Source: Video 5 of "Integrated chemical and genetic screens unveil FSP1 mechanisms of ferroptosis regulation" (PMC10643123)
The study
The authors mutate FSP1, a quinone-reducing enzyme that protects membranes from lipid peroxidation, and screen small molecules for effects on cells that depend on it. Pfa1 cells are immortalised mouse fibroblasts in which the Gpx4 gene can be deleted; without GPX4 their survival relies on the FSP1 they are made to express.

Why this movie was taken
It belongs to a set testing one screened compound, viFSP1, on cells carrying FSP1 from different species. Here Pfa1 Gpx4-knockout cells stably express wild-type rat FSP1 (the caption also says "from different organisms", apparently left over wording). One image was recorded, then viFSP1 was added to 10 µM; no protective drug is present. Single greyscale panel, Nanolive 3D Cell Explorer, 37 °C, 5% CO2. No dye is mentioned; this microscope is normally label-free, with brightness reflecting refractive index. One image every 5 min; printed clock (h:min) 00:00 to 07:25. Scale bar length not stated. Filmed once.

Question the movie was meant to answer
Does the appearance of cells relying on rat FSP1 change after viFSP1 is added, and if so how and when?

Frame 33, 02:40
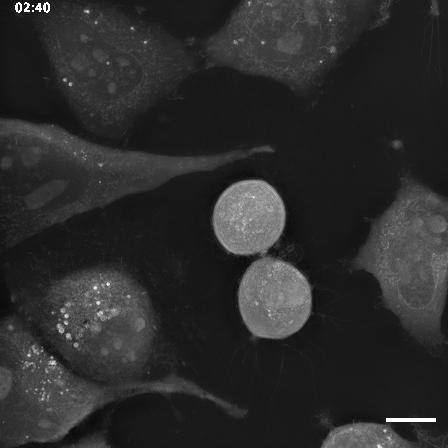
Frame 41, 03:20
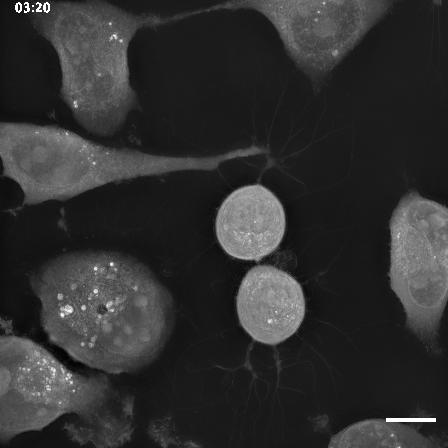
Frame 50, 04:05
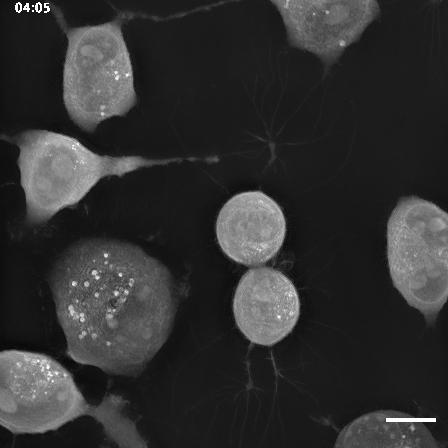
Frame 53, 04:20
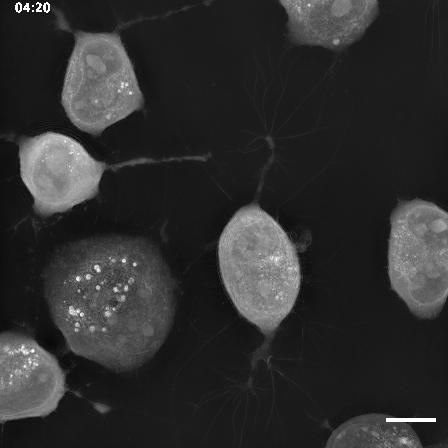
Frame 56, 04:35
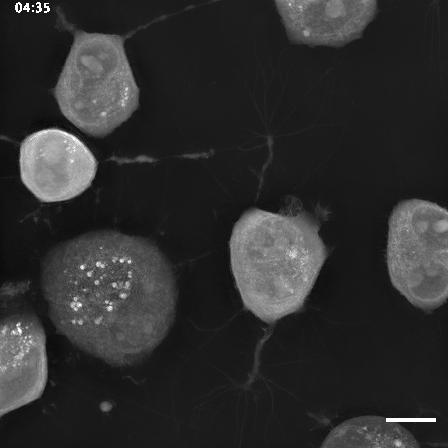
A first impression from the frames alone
Daughters stay round for about 100 minutes, then merge into one cell within a single 5 min interval. Seen: the cell furrows by 02:25. Two spheres touch at a narrow neck until 04:05, neither respreading, and by 04:10 a single smooth oval has nucleus-like areas at both ends. Known: failed abscission or late furrow regression gives binucleate cells, and it also happens spontaneously. Inference: the bridge stayed open and its anchoring gave way abruptly. The long rounded arrest followed by sudden collapse coincides with the field-wide retraction under viFSP1, so peroxidised bridge membrane or weak adhesion (daughters need traction to separate) could contribute. This is one cell; two divisions under viFSP1 plus liproxstatin-1 separated normally.

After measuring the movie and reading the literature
Dividing cell re-merges after 100 minutes apart
In one of the four complete divisions seen across these movies, the two halves of a cell with blocked FSP1 stayed round and joined only by a thin neck for about an hour and forty minutes, then merged within minutes into one cell with two nuclei.

What cannot be settled comes first. There is no vehicle movie, no second movie of rat FSP1 cells under viFSP1 alone, and no membrane, midbody or chromatin label. The cause of this event is untested.

The event itself is clear. One fibroblast entered mitosis about two hours after viFSP1 was added, made a visibly clean anaphase at 02:20 and furrowed by 02:25. The neck fell from 57 px to 0-2 px by frame 38 and stayed there until 04:00; it was 17 px at 04:05 and 68 px at 04:10. The 04:05 reopening is threshold-dependent, the 04:10 merger is not. The change is confined to this cell, so it is not a splice. Two nuclei then share one outline until 07:25.

The best reading is late furrow regression through an uncut bridge. Sister fusion after abscission cannot be excluded, since the bodies look separate at half-peak brightness. Some evidence cuts against easy certainty. Neck widening also occurs in pairs that separated. A liproxstatin-1 pair looked merged for about 20 minutes before resolving. Integrated brightness fell about 9% at the merger, so volume conservation is only approximate. The decisive feature is that this cell never resolved into two.

Of four complete divisions seen, this one merged; the other three did not while in view: two with rat FSP1 plus liproxstatin-1 and one with chicken FSP1 and viFSP1 alone. There, first daughters spread about 15-35 minutes after furrowing and second daughters within roughly 30-50. Here neither spread in 100 minutes. The contrast is suggestive, but one against three has no statistical weight, and chicken FSP1 is about 20-fold less sensitive to viFSP1.

A drug contribution through failed spreading is plausible, because neighbours were retracting. Against it, the merged cell respread within 15 minutes while neighbours stayed retracted, the chicken pair rounded into contact without merging, and detached fibroblasts usually keep such bridges. Spontaneous failure is at least as likely. Nothing tests peroxidised bridge membrane.

The paper uses the videos to illustrate viability and does not mention division in the passages searched. The nearest opened paper, PMC6702736, already describes delayed regression to binucleate cells after loss of adhesion. What is left as new is one filmed instance in a GPX4-null, FSP1-inhibited cell.

Deciding test: many labelled divisions in vehicle, viFSP1, and viFSP1 plus liproxstatin-1, scoring respreading time and regression.

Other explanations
1. Spontaneous failure, unrelated to drug: about 50%. For: one event, immortalised line, no vehicle. Against: unusually long rounded phase, not seen in 3 comparison divisions.
2. Hidden chromatin strand in the bridge: possible under either cause, about 10%. Against: none visible at f30-31. A thin strand would be missed without label.
3. Abscission completed, then sister fusion: about 10%. For: neck 0-2 px at fixed threshold and 0 at half-peak. Against: faint gap material, opening at the neck site. Needs a membrane label.
4. Overlap or tight apposition: about 4%. For: a liproxstatin-1 pair mimics merger at f42-45 and then resolves. Against: here the single outline never resolves in 3 h 15 min.
5. Splice, focus or stage artefact: under 1%.
6. Peroxidised bridge membrane specifically: about 5%, a sub-case of the drug account; no data address it.

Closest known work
Nearest: PMC6702736 (opened). Detached human fibroblasts stall with an uncut bridge; after re-adhesion most divide by traction, and a few become binucleate by furrow regression as septin leaves the bridge. Same: late regression after a non-spreading phase. Differs: suspension culture, human cells, no ferroptosis.
PMC5823655 (opened): traction breaks an uncut bridge; late-stage regression is rare; adherent cells normally take 2-3 h to divide.
PMC4854907 (opened): oxidised photoreceptor membrane, with raised ROS, causes cytokinesis failure in retinal pigment cells; 48 h, fixed cells, phagocytic load, no FSP1 or GPX4.
Only search openings read: PMC5680555, PMC4910772.
Left as new: one filmed instance in a GPX4-null, FSP1-inhibited fibroblast; no causal claim. Title/abstract searches found no FSP1/GPX4 link to cytokinesis failure.

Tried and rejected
Splice or stage jump: rejected. Overlap: strongly disfavoured but given more weight after the Lip-1 pair mimicked it. Neck width as a diagnostic: rejected, it also widens in 2 of 2 pairs measured that separated. Automated search for missed divisions: weak; it flagged the main, chicken and second Lip-1 divisions but missed the first Lip-1 one. Its only homogeneous hits in the three movies without divisions are a rounding cell in the human movie (f37-47), which keeps its nucleoli and does not divide. Absence in those movies therefore rests on contact sheets every 25 min. Right-edge neighbour with two nuclear compartments: not counted, not seen dividing. Rounding as sufficient cause: the chicken pair rounded and touched without merging, though its bridge was over 4 h old.

